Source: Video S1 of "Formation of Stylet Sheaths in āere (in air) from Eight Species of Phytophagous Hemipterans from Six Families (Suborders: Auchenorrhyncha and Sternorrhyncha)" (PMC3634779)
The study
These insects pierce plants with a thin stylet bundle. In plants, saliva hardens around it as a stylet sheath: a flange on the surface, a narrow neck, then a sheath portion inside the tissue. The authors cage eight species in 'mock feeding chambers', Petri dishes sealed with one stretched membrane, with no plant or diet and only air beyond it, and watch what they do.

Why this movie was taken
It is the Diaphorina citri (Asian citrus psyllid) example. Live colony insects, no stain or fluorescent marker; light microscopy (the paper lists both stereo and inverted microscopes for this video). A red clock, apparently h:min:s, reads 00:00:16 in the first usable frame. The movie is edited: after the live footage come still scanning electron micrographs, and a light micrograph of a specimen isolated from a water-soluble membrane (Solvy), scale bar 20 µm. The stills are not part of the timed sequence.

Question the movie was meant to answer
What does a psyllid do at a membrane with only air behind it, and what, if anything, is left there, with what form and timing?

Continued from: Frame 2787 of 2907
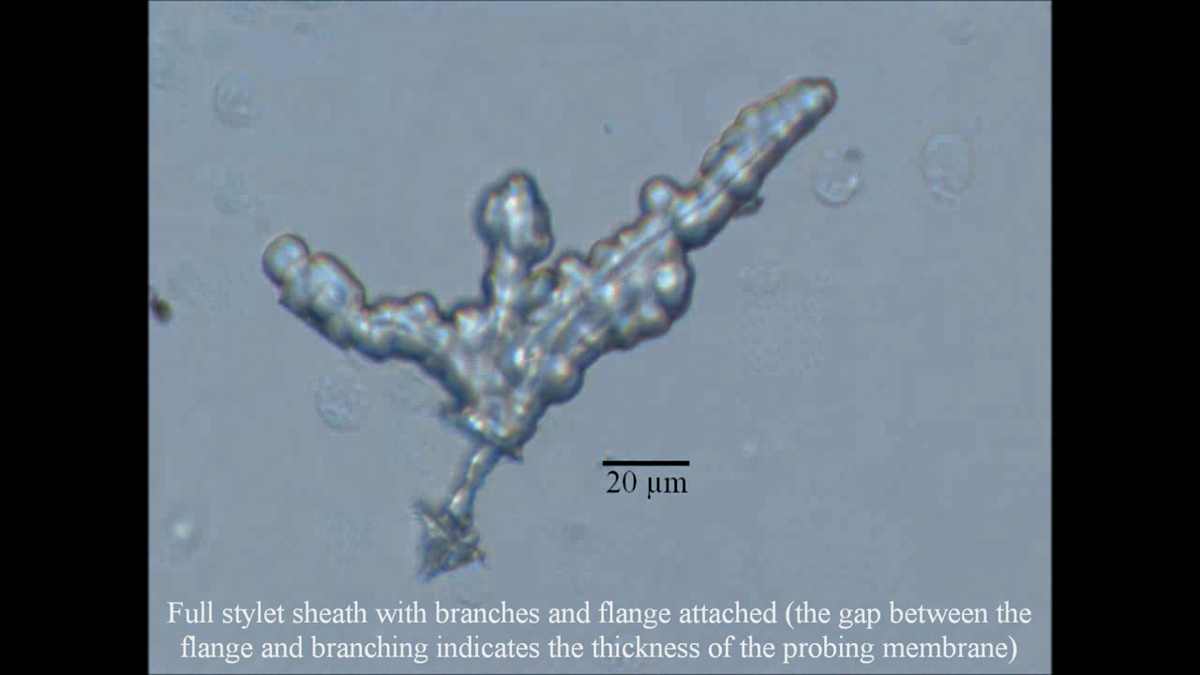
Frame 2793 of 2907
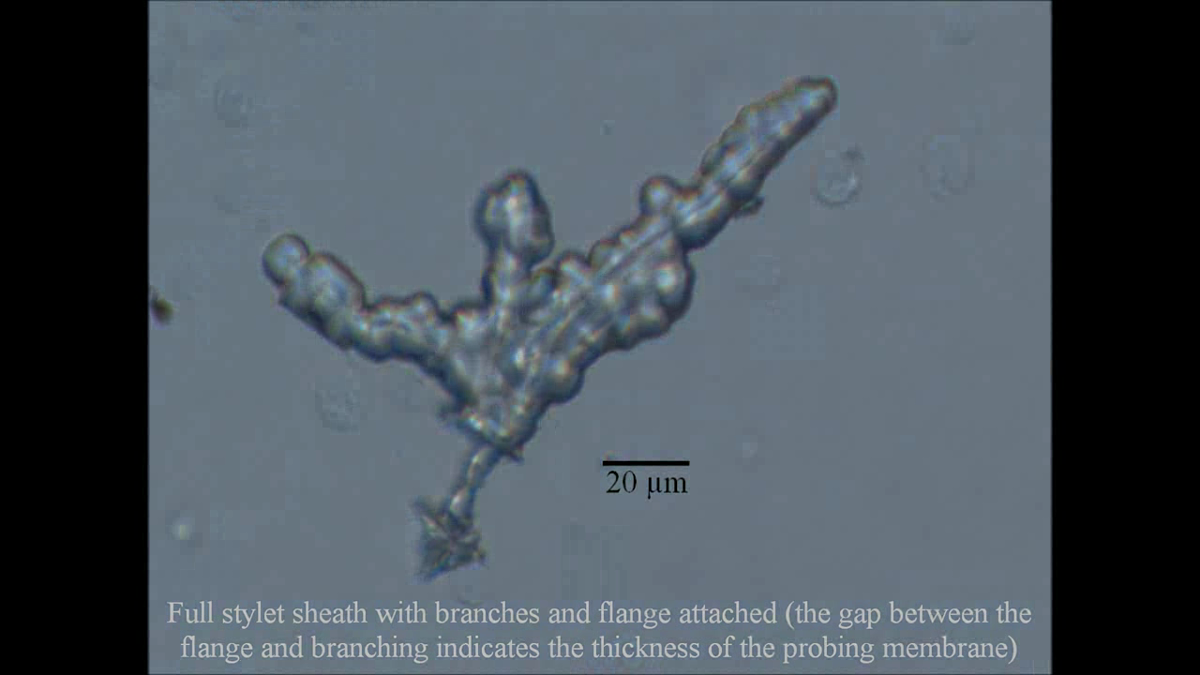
The psyllid's sheath does not change here: the still is fading out, and the arms, hub, neck and flange keep their outlines and relative positions.

Its geometry adds one point about probing. The outermost arms diverge by roughly a right angle from the hub, in projection, while the neck meets the hub's flat base almost squarely. The stylets probably passed straight through the membrane, then were redirected widely once its grip ended. That fits the sideways swings seen in air from about 1:15 to 1:24, though those tilted the probe less, and flattening during mounting could have altered the angles.

Together, the live footage shows a deposit that lengthens, waves, then holds still and stays on the membrane after the insect leaves, and the stills show that psyllid saliva can set into a flanged, branched sheath without plant tissue. The stills cannot time the branching, and no frame links this specimen to the filmed probe. Whether air, drying or the saliva's own chemistry drives the setting remains untested here.

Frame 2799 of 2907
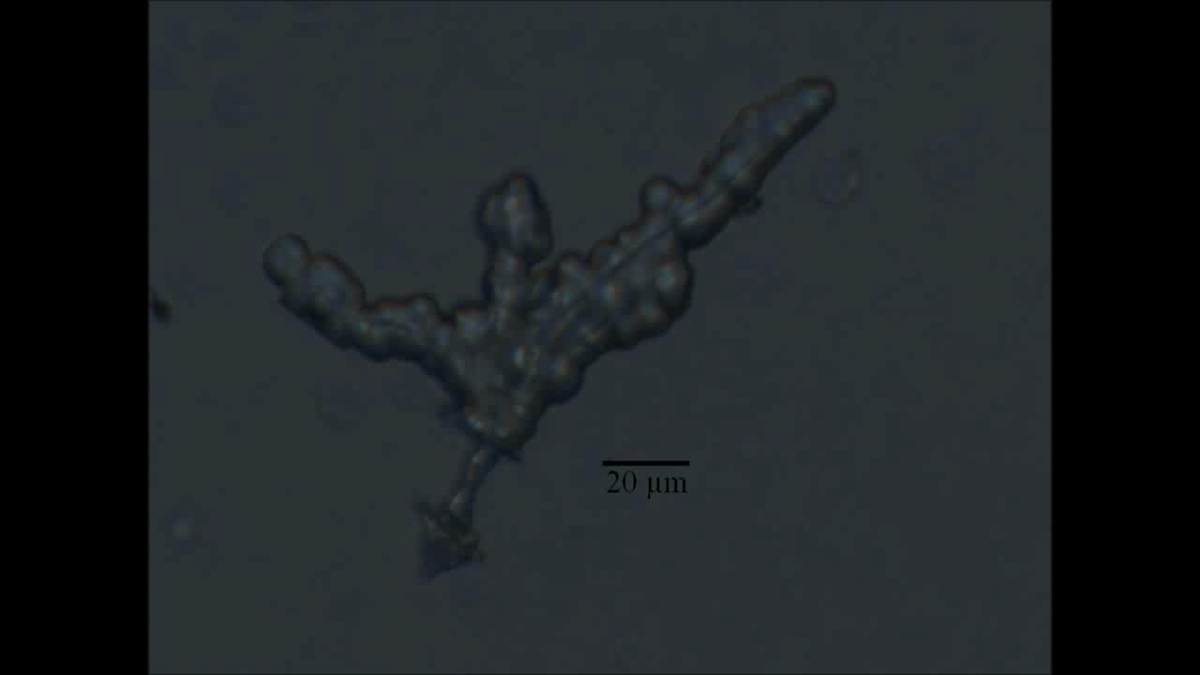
The psyllid's sheath shows no change over this interval. It is a fixed specimen, and its arms, hub, neck and flange keep the same outlines and positions as the still fades.

The neck does bear on the open question of setting. It apparently hardened inside the puncture, where saliva would be enclosed by membrane and stylets and have little direct contact with air. It still joins flange to hub after isolation, so the saliva probably set as one coherent piece along the whole path. That makes surface drying alone a less likely explanation and fits chemistry carried in the saliva itself, such as oxidative cross-linking. This is only suggestive: oxygen could have diffused in from either end, a water-absorbing membrane such as Solvy could have drawn water out of the saliva, and the neck could have finished setting after the stylets left.

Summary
A psyllid probes through a short labium that guides its stylets and delivers gelling saliva. The insect stands on the membrane at 0:16, and its labial tip moves out to the film at about 0:19–0:21; flange secretion then, and piercing at 0:58, rest on captions. A bright probe appears at the labial tip by about 1:02, roughly doubles in length by 1:12 and grows by about another third by 1:25. Its outer half swings from side to side, most widely at 1:15–1:24, bends briefly at 1:42 and 1:44, and then stays straight and nearly still. Another insect jostles the psyllid at 1:53–1:54, making it flare its wings, and at 2:27–2:36 it pulls away, yet the probe hardly moves, so the site is probably anchored. The psyllid is still there at 8:39, with the probe no longer. By 9:11 its mouthparts have come free, and at 9:13–9:19 it walks off, leaving a deposit of about the probe's full length. Micrographs of fixed specimens, not shown to be the filmed deposit, reveal beaded sheaths, some branched, one with flange and neck attached. The saliva therefore sets into organised structures without plant tissue, probably through its own chemistry and the insect's motor routine.

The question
Largely answered. With only air beyond the membrane, the psyllid holds a probe at one site for roughly nine minutes, extends and waves it, and leaves a fixed deposit (frames 747, 1083, 1413, 1755, 1983, 2145). Timing is fair: waving gives way to stillness within about 20 s, less than 50 s after the captioned piercing, with little visible growth afterwards. Stillness suggests stiffening but does not measure it. Live form is a slim, kinked stalk with a knob. The stills answer form better: beaded, single or branched sheaths with a flange and a narrow neck (2283, 2295, 2625, 2787–2799). Flange and piercing times rest on captions, cuts hide about six minutes and the release itself (8:39–9:11), and no frame links the filmed probe to a micrographed sheath.

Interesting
1. Sheaths are built of rounded units, some bead-like and some sausage-like. Saliva may be released in pulses coupled to stylet strokes, with each unit firming before the next, as described in aphids [PMC3462764]. Moderately sure; a liquid coating breaking into beads is the alternative. High-speed, high-magnification video with electrical penetration graph recording could match units to strokes.

2. The probe swings in air, and several arms join one hub and neck, so the stylets probably withdrew and redirected repeatedly through one puncture. Searching may be an internal routine needing neither tissue nor sap. Fairly sure of redirection, less of its cause. Compare swing angle, branch number and probe duration with air, water, sugar or phloem extract beyond the membrane.

3. The anchor withstood a collision and pulling, yet the stylets later came out and left the deposit. Set saliva may grip the membrane but slide on cuticle, or the insect may release by a particular retraction movement. Tentative, because release was not shown. Film withdrawal continuously, measure pull-off forces, and examine withdrawn stylets for residue.

